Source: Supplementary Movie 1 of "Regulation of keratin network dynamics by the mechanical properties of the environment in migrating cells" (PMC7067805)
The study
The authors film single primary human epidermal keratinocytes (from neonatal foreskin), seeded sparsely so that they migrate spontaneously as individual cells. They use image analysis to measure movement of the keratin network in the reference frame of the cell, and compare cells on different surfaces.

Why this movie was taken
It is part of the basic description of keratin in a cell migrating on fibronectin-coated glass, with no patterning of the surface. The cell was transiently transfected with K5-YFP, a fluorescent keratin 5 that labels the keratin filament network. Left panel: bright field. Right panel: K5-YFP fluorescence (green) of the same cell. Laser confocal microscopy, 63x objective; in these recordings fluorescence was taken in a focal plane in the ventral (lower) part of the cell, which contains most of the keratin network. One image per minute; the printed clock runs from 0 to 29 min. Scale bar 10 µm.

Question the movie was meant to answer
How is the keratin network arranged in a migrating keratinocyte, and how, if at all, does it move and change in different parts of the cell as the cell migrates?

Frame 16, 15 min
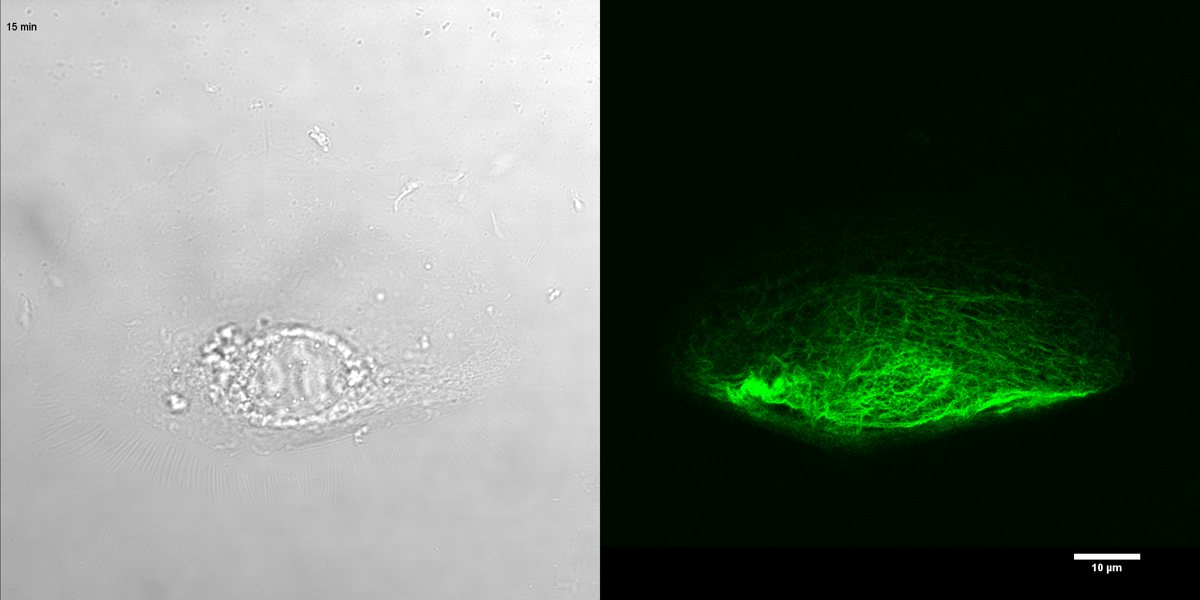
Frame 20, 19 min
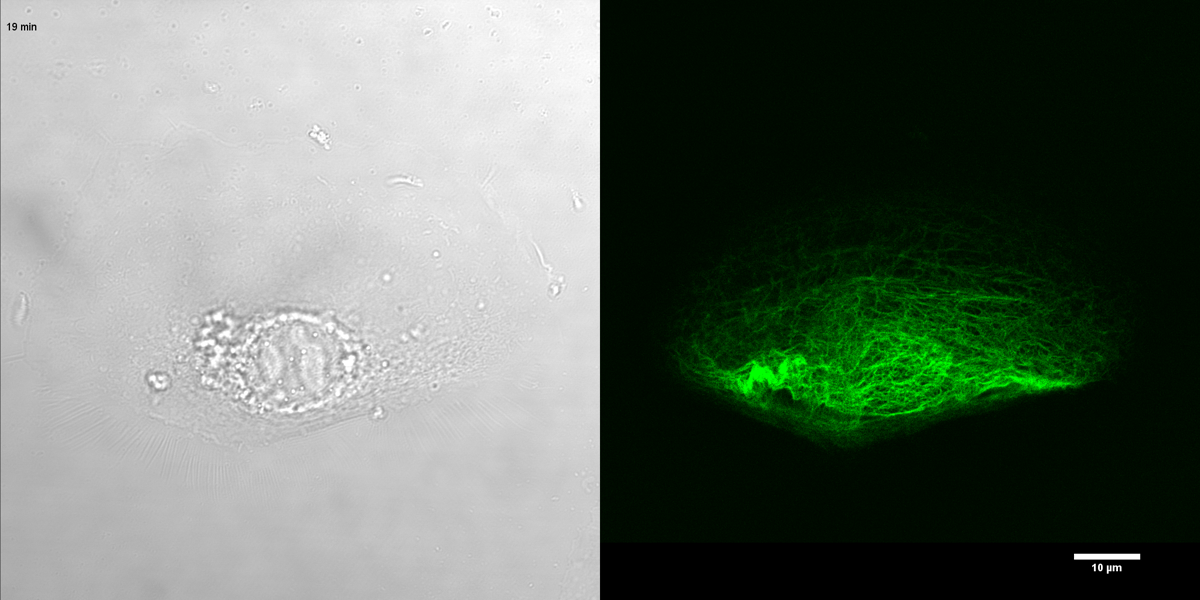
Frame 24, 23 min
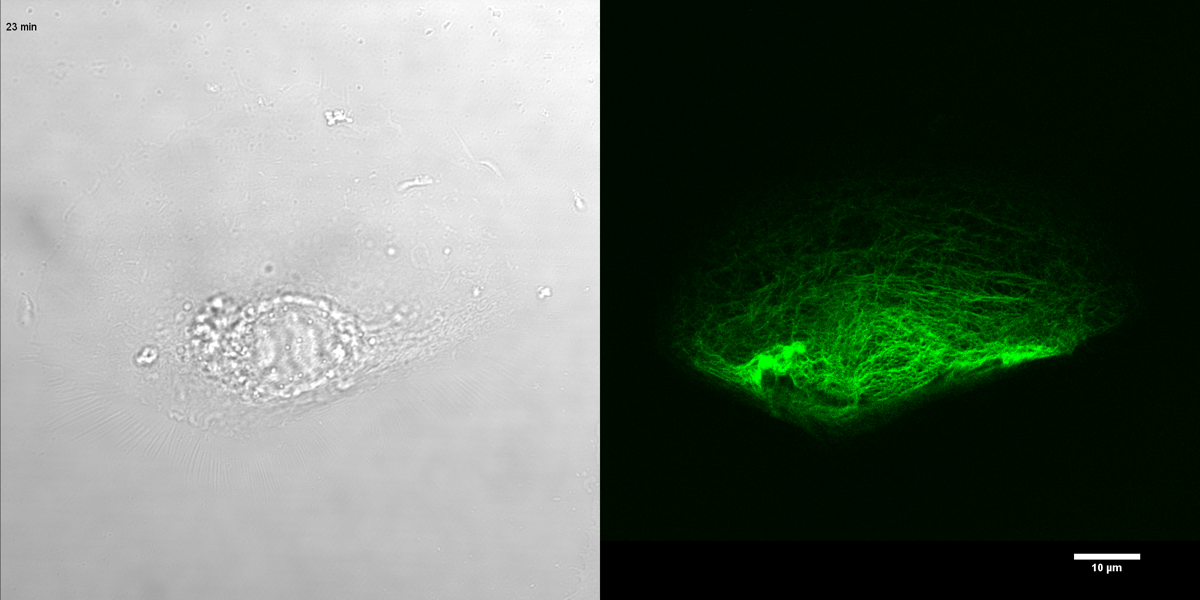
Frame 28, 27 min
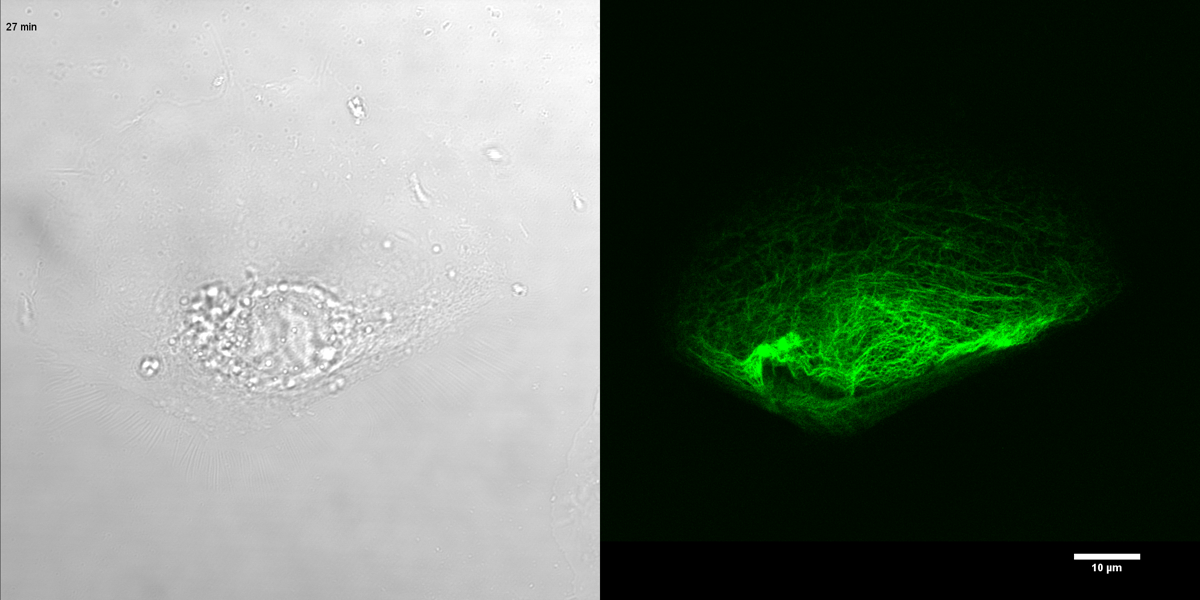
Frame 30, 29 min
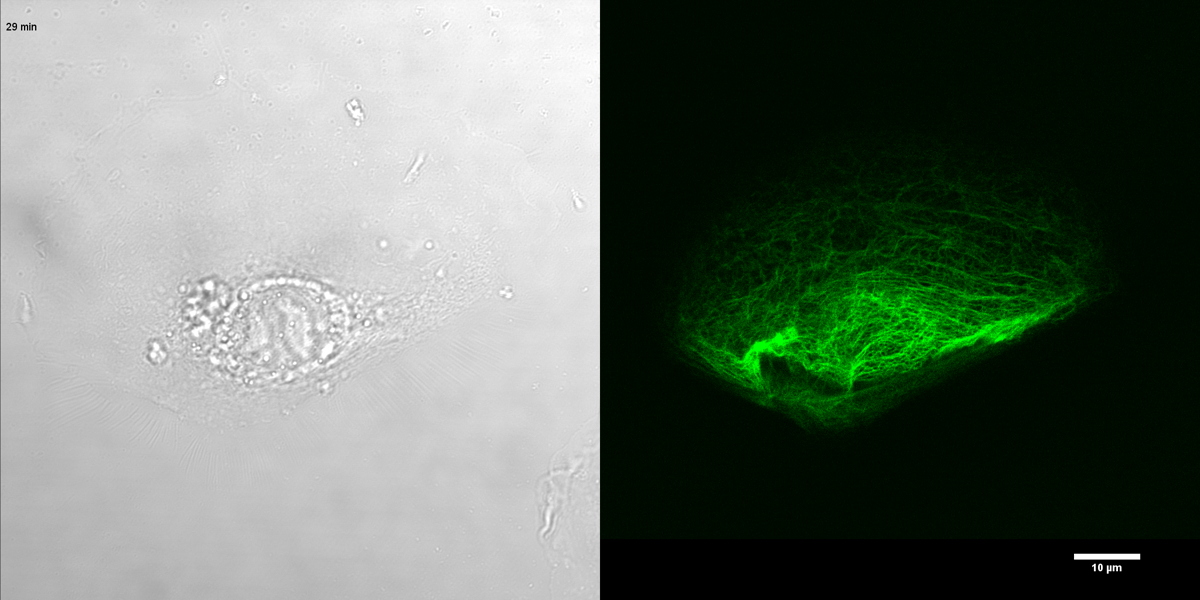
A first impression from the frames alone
A point-like keratin node forms as the rear sharpens into a V, and the nuclear mesh later fans out from it. Frames: a short fore-aft streak is visible behind the mesh from about 12-14 min, roughly ten minutes before the notes describe a cord. It appears as the rear becomes a V and stays close to the V's apex. By 23-29 min strands that belonged to a loop-like mesh radiate from this one point. Known: keratin can couple to adhesions through plectin and to the nuclear envelope through plectin and nesprin-3. Inference: a small persistent rear anchor could be pulling an isotropic cage into an aligned fan, so the node may help cause the lagging apex. The alternative is that keratin is passively drawn to a point wherever the membrane lags.

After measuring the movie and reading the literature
Keratin strands converge behind a migrating cell's nucleus
In one crawling skin cell, keratin filaments gather into a small streak behind the nucleus and nearby filaments later line up with it, but the streak travels with the keratin network and falls further from the cell's pointed rear, so the movie does not support it being an anchor that shapes the rear.

First, what could not be tested: there is no adhesion marker, z-stack or laser cut, and the sequence occurs in 1 cell and in 0 of 3 other movies. Cause is therefore untested.

A crawling keratinocyte carries its nucleus near the rear, with keratin around it and thick bundles running to both rear corners. The first reader saw a keratin node form as the rear sharpened into a V, and asked whether it anchors the rear and combs the nuclear mesh into a fan.

The structure is real. A short fore-aft streak is visible from frames 12-13, exceeds lateral controls in frames 10-15 (10 of 22 frames overall), and forms a continuous line to frame 30. The rear angle narrows from 162° at frame 10 to 129° at frame 27. Streak and V begin within 1-3 minutes of each other, and a slight streak lead is possible. Nearby strands stay near 3-7° until frame 18, then turn to about 25°, so the fan is late. It is also local: strands further right were oblique and coherent early, so the mesh was not isotropic.

The anchor reading fares poorly. The gap between streak and apex grows in 4 of 4 analyses (4.1 to 7.7 µm in one), while distance to a mesh patch is steady in 2 of 2 tracks. The network ahead shortens in 4 of 4 time blocks, where a taut anchor predicts lengthening. An earlier V at frame 7 had no streak at its apex. The simplest inference is a gathering of ventral network where rear bundles meet, carried with the mesh as the rear flank tilts.

Some measurements go the other way. The network also narrows sideways in 4 of 4 blocks, the nucleus moves 2.6 µm further than the ventral mesh, and lagged correlation does not show the edge leading the strands. A weak or sliding attachment remains possible.

Focus is a serious confound. The front-to-mesh brightness ratio rises from 0.12 to 0.52, so part of the change from honeycomb to fan may be a change of layer, and the strain and outline may be biased.

Movie 4 shows a rear keratin concentration some micrometres from an actin convergence, but the search was centred on the keratin. The source still of this movie, Fig S2C, precedes the fan; Fig 5A shows rear-tip convergence in a stripe cell without comment. The nearest opened paper, PMC7924876, shows keratin bundles held at hemidesmosomes.

Verdict: a real, modest arrangement in one cell; anchoring not supported.

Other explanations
(1) Focal-plane drift exposes another layer: about 22% as main cause, probably contributory. For: front-to-mesh brightness rises from 0.12 (frame 9) to 0.52 (frame 30) while the mesh dims from 138 to 88; segmented area is least at frame 9, when a sharp round honeycomb is seen. Against: patches track from frame 13 to 30 with frame-to-frame correlations of about 0.88-0.98; flattening or new front keratin could also change the ratio.
(2) Adhesion-linked anchor, fixed or sliding (first reader): about 8%. For: early streak, lateral convergence, ventral mesh lagging the nucleus. Against: the streak travels further than the apex and the network ahead shortens in 4 of 4 blocks. A fixed anchor is disfavoured; a sliding one is not excluded. No adhesion marker.
(3) Actin bundles gather keratin: about 10%. For: in 10 of 10 sampled Movie 4 frames actin convergence scores 0.38-0.53 (medians 0.07-0.17) within roughly 4-9 µm of the brightest keratin. Against: that maximum was searched for only around the keratin peak, so closeness is partly built in; the keratin convergence maximum does not coincide with it; no actin in Movie 1.
(4) Noise, saturation or splicing: rejected. Saturation 0.1-0.4%, even frame differences; streak above controls in frames 10-15.

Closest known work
Nearest opened: PMC7924876 (passages). Keratin bundles stay attached to integrin β4/BPAG-1 sites as straight radial filaments while the network retracts under actin/microtubule inhibitors; in migrating cells hemidesmosomes form and keratin nucleates at the leading edge and hemidesmosomes are lost at trailing edges. Same: keratin focused on local sites. Differs: drug-treated or leading-edge setting, with adhesion markers.
PMC7067805 (source, opened): same cell; forward keratin flow at the back, lateral bundles; no node.
PMC13558057 (opened by passages): stretched MDCK sheets form a keratin knot with radiating bundles as the nucleus leaves its cage. Differs: sheets, hours, desmosome-linked.
PMC4805305 and PMC9131083 (abstracts only, not opened): plectin as keratin anchor; keratin organisation and traction.
Left as new: only the description, in 1 cell, of a streak behind the nucleus with late local strand realignment.

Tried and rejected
Fixed anchor: disfavoured. Tension on the mesh: shortening, not lengthening. Edge-leads-strands by lagged correlation: not shown. Patch contrast as a continuous detector: fails in 10 of 22 frames, ties in 2. The two streak tracks disagree by 8-14 px, so conclusions were checked in both. The percentile column of the convergence map is invalid because undefined points were counted; printed 99th percentiles used. First strain script crashed and was rerun. Correction to my first filing: rear-band speed is 2.8-2.9 px/min forward, not 2.5-3.1. Substrate drift unresolved: the lower border of the green panel moves between 540 and 560 px while a bright-field smudge, perhaps optical dirt, stays still, and no fixed speck was found; conclusions rest on relative motion.

